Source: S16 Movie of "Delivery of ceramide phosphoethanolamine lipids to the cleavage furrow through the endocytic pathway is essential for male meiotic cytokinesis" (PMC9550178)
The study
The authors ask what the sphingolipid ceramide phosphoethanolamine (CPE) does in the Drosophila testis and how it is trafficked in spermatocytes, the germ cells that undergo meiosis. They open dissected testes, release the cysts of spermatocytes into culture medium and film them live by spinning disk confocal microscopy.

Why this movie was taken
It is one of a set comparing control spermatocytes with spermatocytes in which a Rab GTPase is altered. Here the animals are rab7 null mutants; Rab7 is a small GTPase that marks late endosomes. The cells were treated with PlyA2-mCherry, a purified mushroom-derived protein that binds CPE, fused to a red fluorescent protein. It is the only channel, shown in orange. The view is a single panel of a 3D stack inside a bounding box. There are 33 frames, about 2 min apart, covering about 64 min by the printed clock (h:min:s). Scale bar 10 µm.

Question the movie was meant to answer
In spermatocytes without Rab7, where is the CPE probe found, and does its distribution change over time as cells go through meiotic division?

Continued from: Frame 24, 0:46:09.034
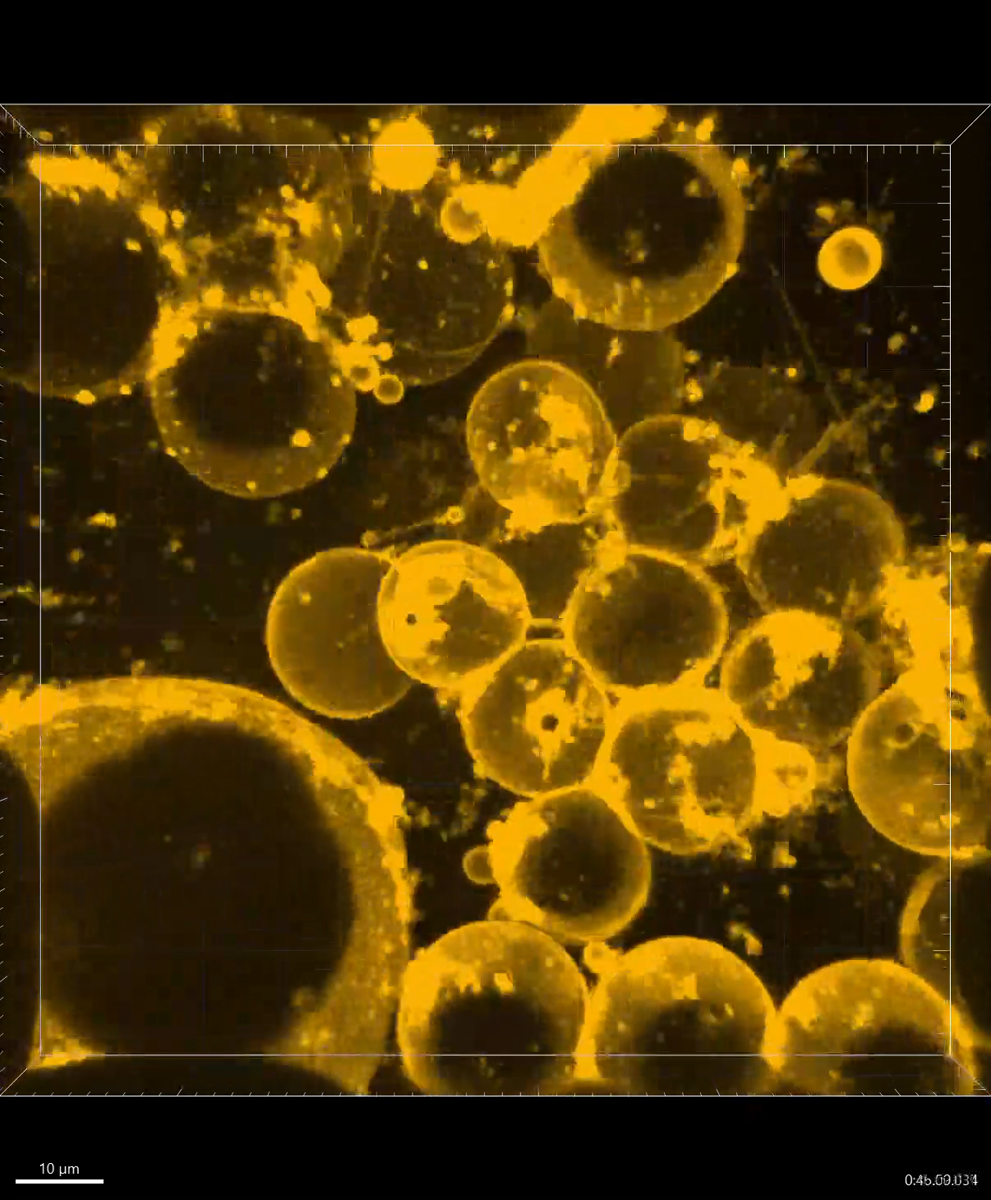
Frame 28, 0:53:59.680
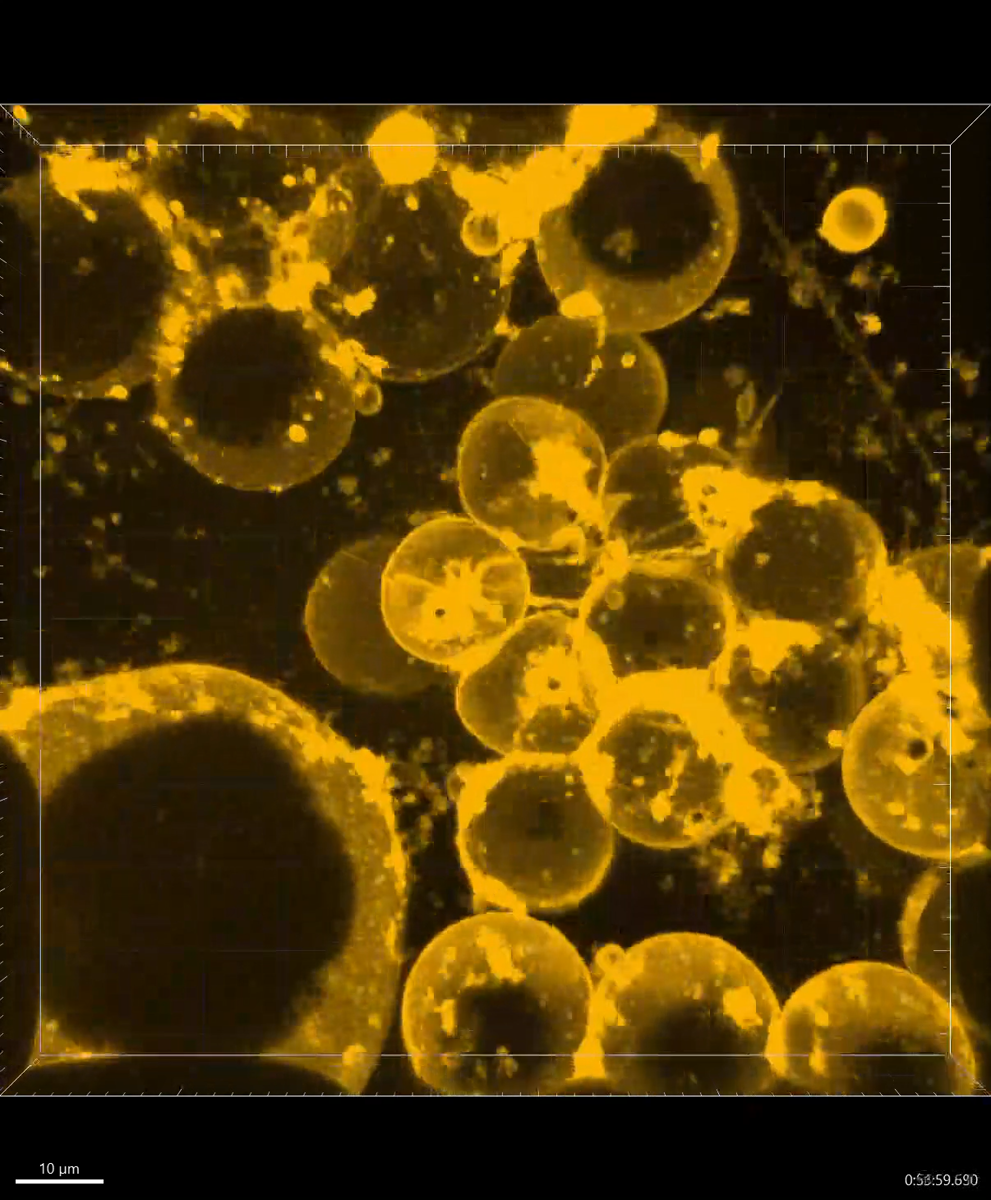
The daughters stay in the pause after the first division: none develops a furrow, and the group packs more tightly. The lowest daughter moves about 5 µm toward its neighbours, and some daughters flatten or become slightly oval where cells press together. Controls spend about 54 minutes in interkinesis [PMC5957430], so pressure explains these shapes better than early meiosis II. The partly hidden left cell shifts under its sister and dims, probably lying deeper in the stack.

CPE probe stays mostly in outlines and patches, without filling interiors. The left daughter's patch changes from a broad sheet to a branched, radiating shape within minutes, suggesting folded or tethered surface membrane, though tubular endosomes could look similar. Unlabelled spots about 1–2 µm wide persist within patches in three cells. The left daughter's keeps a steady width of about 1 µm as the patch reshapes around it, as a ring canal seen face-on would; vacuoles or label gaps remain possible.

The link between two daughters survives, narrowing and stretching from about 4 to 5–6 µm, so it is a durable physical connection, though cytoplasmic continuity is unproven. The lowest daughter's first rounded body becomes partly hidden against the edge, while a smaller second one is distinct lower down by 50 minutes. Blebs or attached vesicles would behave this way.

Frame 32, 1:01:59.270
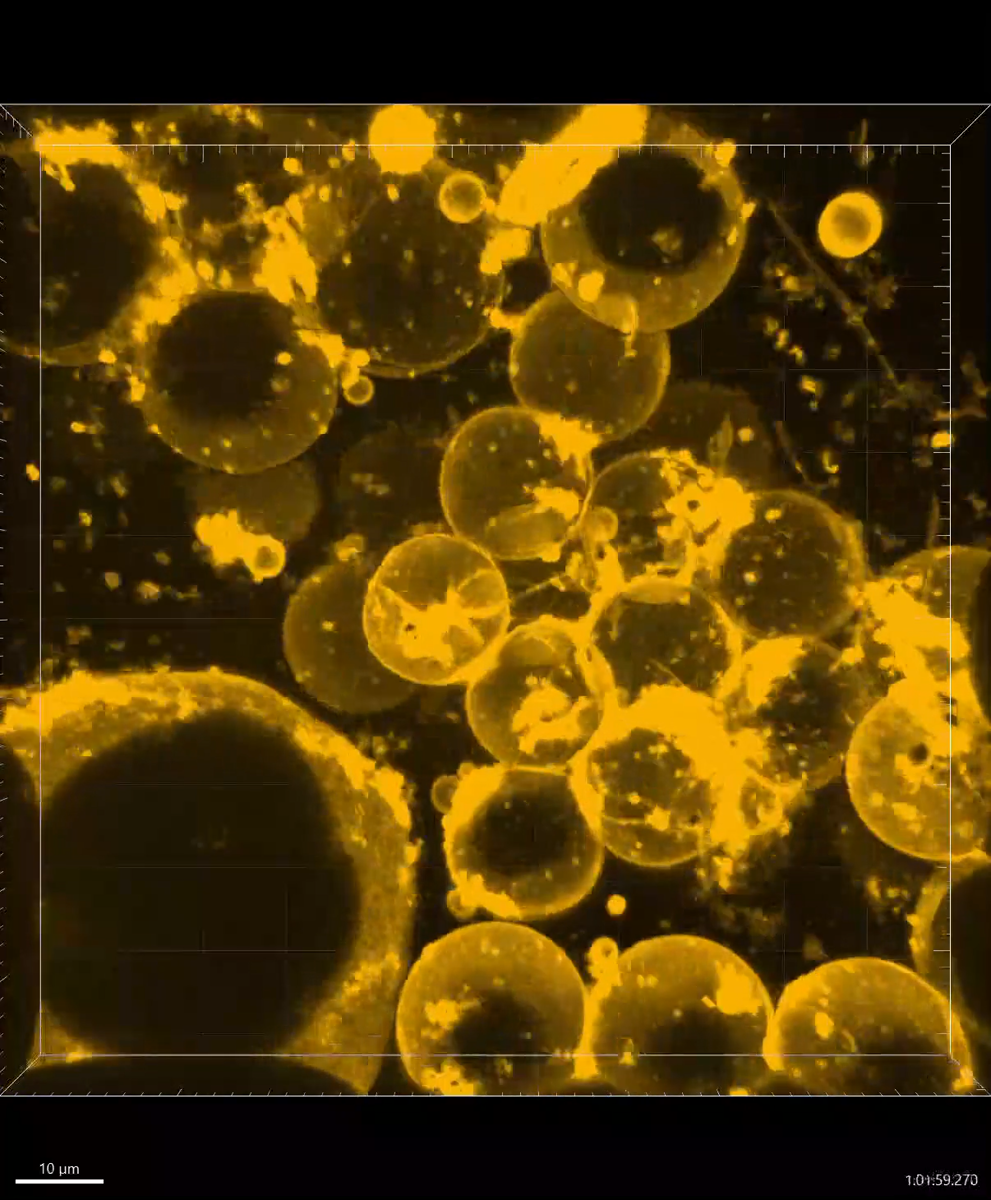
The daughters remain in the pause after the first division: none elongates or furrows, and the lower row and large cell stay undivided. With an interkinesis of about 54 minutes in controls [PMC5957430] and furrows that closed near 40 minutes, meiosis II would not yet be expected at 62. CPE probe still lies mainly in outlines, contacts and patches, without progressive filling of interiors.

The parallel-walled link between two daughters is lost from view by 60 minutes as the daughter below rises against it. A separate oblique thread, already present above the link at 56–58 minutes, remains across the wider gap. The thread is probably stretched membrane; whether the link was a bridge stays open, since its end may be hidden by overlap. The lowest daughter's two rounded bodies persist at its edge and are probably blebs or attached vesicles.

The left daughter's branched patch keeps its unlabelled spot, still about 1 µm wide, while straight arms reach the cell edge, which fits tethered or folded surface membrane better than mobile endosomes. Sharp-edged lenses in two other daughters may be contact faces or overlaps. The partly hidden cell remains visible, and other dim cells appear, so cells are drifting or the focus has shifted.

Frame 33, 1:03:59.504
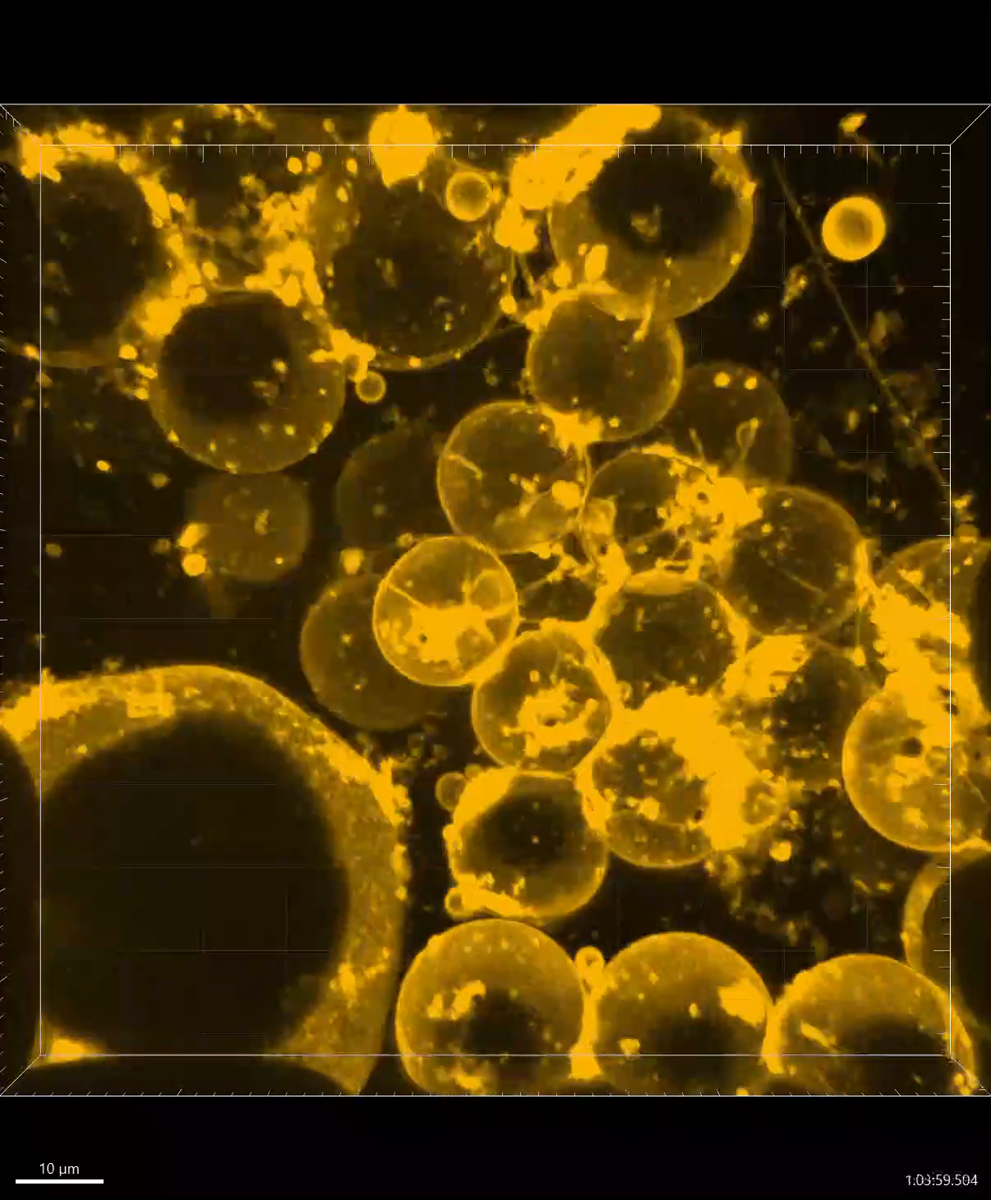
The daughters end the movie still paused after their first division: none elongates or furrows, and the lower row and large cell remain undivided. Loss of Rab7 therefore did not prevent the one round of cytokinesis seen here. The recording stops only about 25 minutes after the last furrows closed, shorter than the interkinesis of about 54 minutes measured in controls [PMC5957430], so the absence of meiosis II is expected and says nothing about a block.

CPE probe stays in outlines, contacts and patches. The left daughter keeps its unlabelled spot and its straight arm to the cell edge, and a similar short strand now reaches inward from the edge of the daughter above it, again resembling a surface fold or tether. The oblique thread still crosses the gap between the left and middle daughters and meets beaded material at its far end, perhaps stretched membrane. A bright clump beside a dim upper-left cell shrinks to small bodies within two minutes, as loosely attached membrane would.

Several dim cells sharpen together, so depth has probably shifted. Without an endosome marker, limited uptake remains possible, but bulk filling of dividing cells was not seen.

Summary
Fly primary spermatocytes develop in cysts and must add surface membrane as a cleavage furrow divides them. PlyA2-mCherry binds CPE on their surfaces and can reach the interior if membrane is taken up or a cell is damaged.

From 0 to 16 min the rab7 null spermatocytes stay round. CPE probe is strongest at surfaces and contacts, with scattered bright bodies elsewhere. From about 18 min a central group enters cytokinesis. One cell leads and its neighbours follow within about 10 min; by 32 min they are two-lobed, with lobes about 17 µm across. Two cells divide on a tilted axis, and the rimmed opening between their lobes, probably the furrow seen obliquely, narrows from about 12–13 µm at 26 min to 2–4 µm at 40. This is probably meiosis I, and loss of Rab7 did not visibly block furrow ingression.

From 40 to 64 min the daughters do not divide again. They loosen, drift and repack, while CPE label on them forms patches and strands. The lower row and the much larger, punctate cell never divide. Controls spend about 54 min in interkinesis [PMC5957430], so the movie ends too early to test meiosis II. Round unlabelled spots 1–2 µm wide are candidates for ring canals, but this is unproven.

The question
The movie answers this partly. In these rab7 null cells CPE probe lies mainly at the surface and at contacts before division (0 and 16 min), during furrowing (24–32 min) and afterwards (40–64 min). It follows the changing surface and rims the furrows, without obvious furrow enrichment or bulk filling of the cells.

The distribution does change: scattered clusters and puncta give way to patches and strands on several daughters (40, 54 and 64 min). Rotation and focal shifts could contribute. In the companion wild-type film, spermatocytes show more bright bodies (ten or more over the middle of a cell, against about two to nine here) and weaker surfaces. That fits CPE staying at the surface when Rab7 is missing. The two films differ in display and in their cells, and the single-channel, partly saturated rendering cannot separate endosomes from surface membrane, so this is a tendency, not proof.

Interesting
1. The central spermatocytes divide in a staggered sequence while the lower row stays undivided. Bridges may share a division signal within one cyst; similar age would also explain it. The timing is clear, the cause uncertain. Marking ring canals and a cell-cycle reporter, then severing bridges by laser, would test this.

2. Unlabelled spots 1–2 µm wide persist in several daughters and in the undivided cell at the far edge (16–64 min). One hole narrows from about 2.7 µm at 38 min to 1.8 µm at 46; another, about 1 µm wide, appears beside its cell's sister. Ring canals in these cells are 1–2 µm wide [PMC8870657], so I moderately favour new ring canals in the daughters and older ones in the undivided cell, over vacuoles or label gaps. A ring canal marker with a second membrane dye would decide.

3. Daughters gain branched patches and straight strands reaching the cell edge (54–64 min). These may be surplus surface folded after division, tethers or tubular endosomes; I moderately favour surface membrane. Quenching or stripping surface probe, with electron microscopy and matched controls, would test this and any role of Rab7.

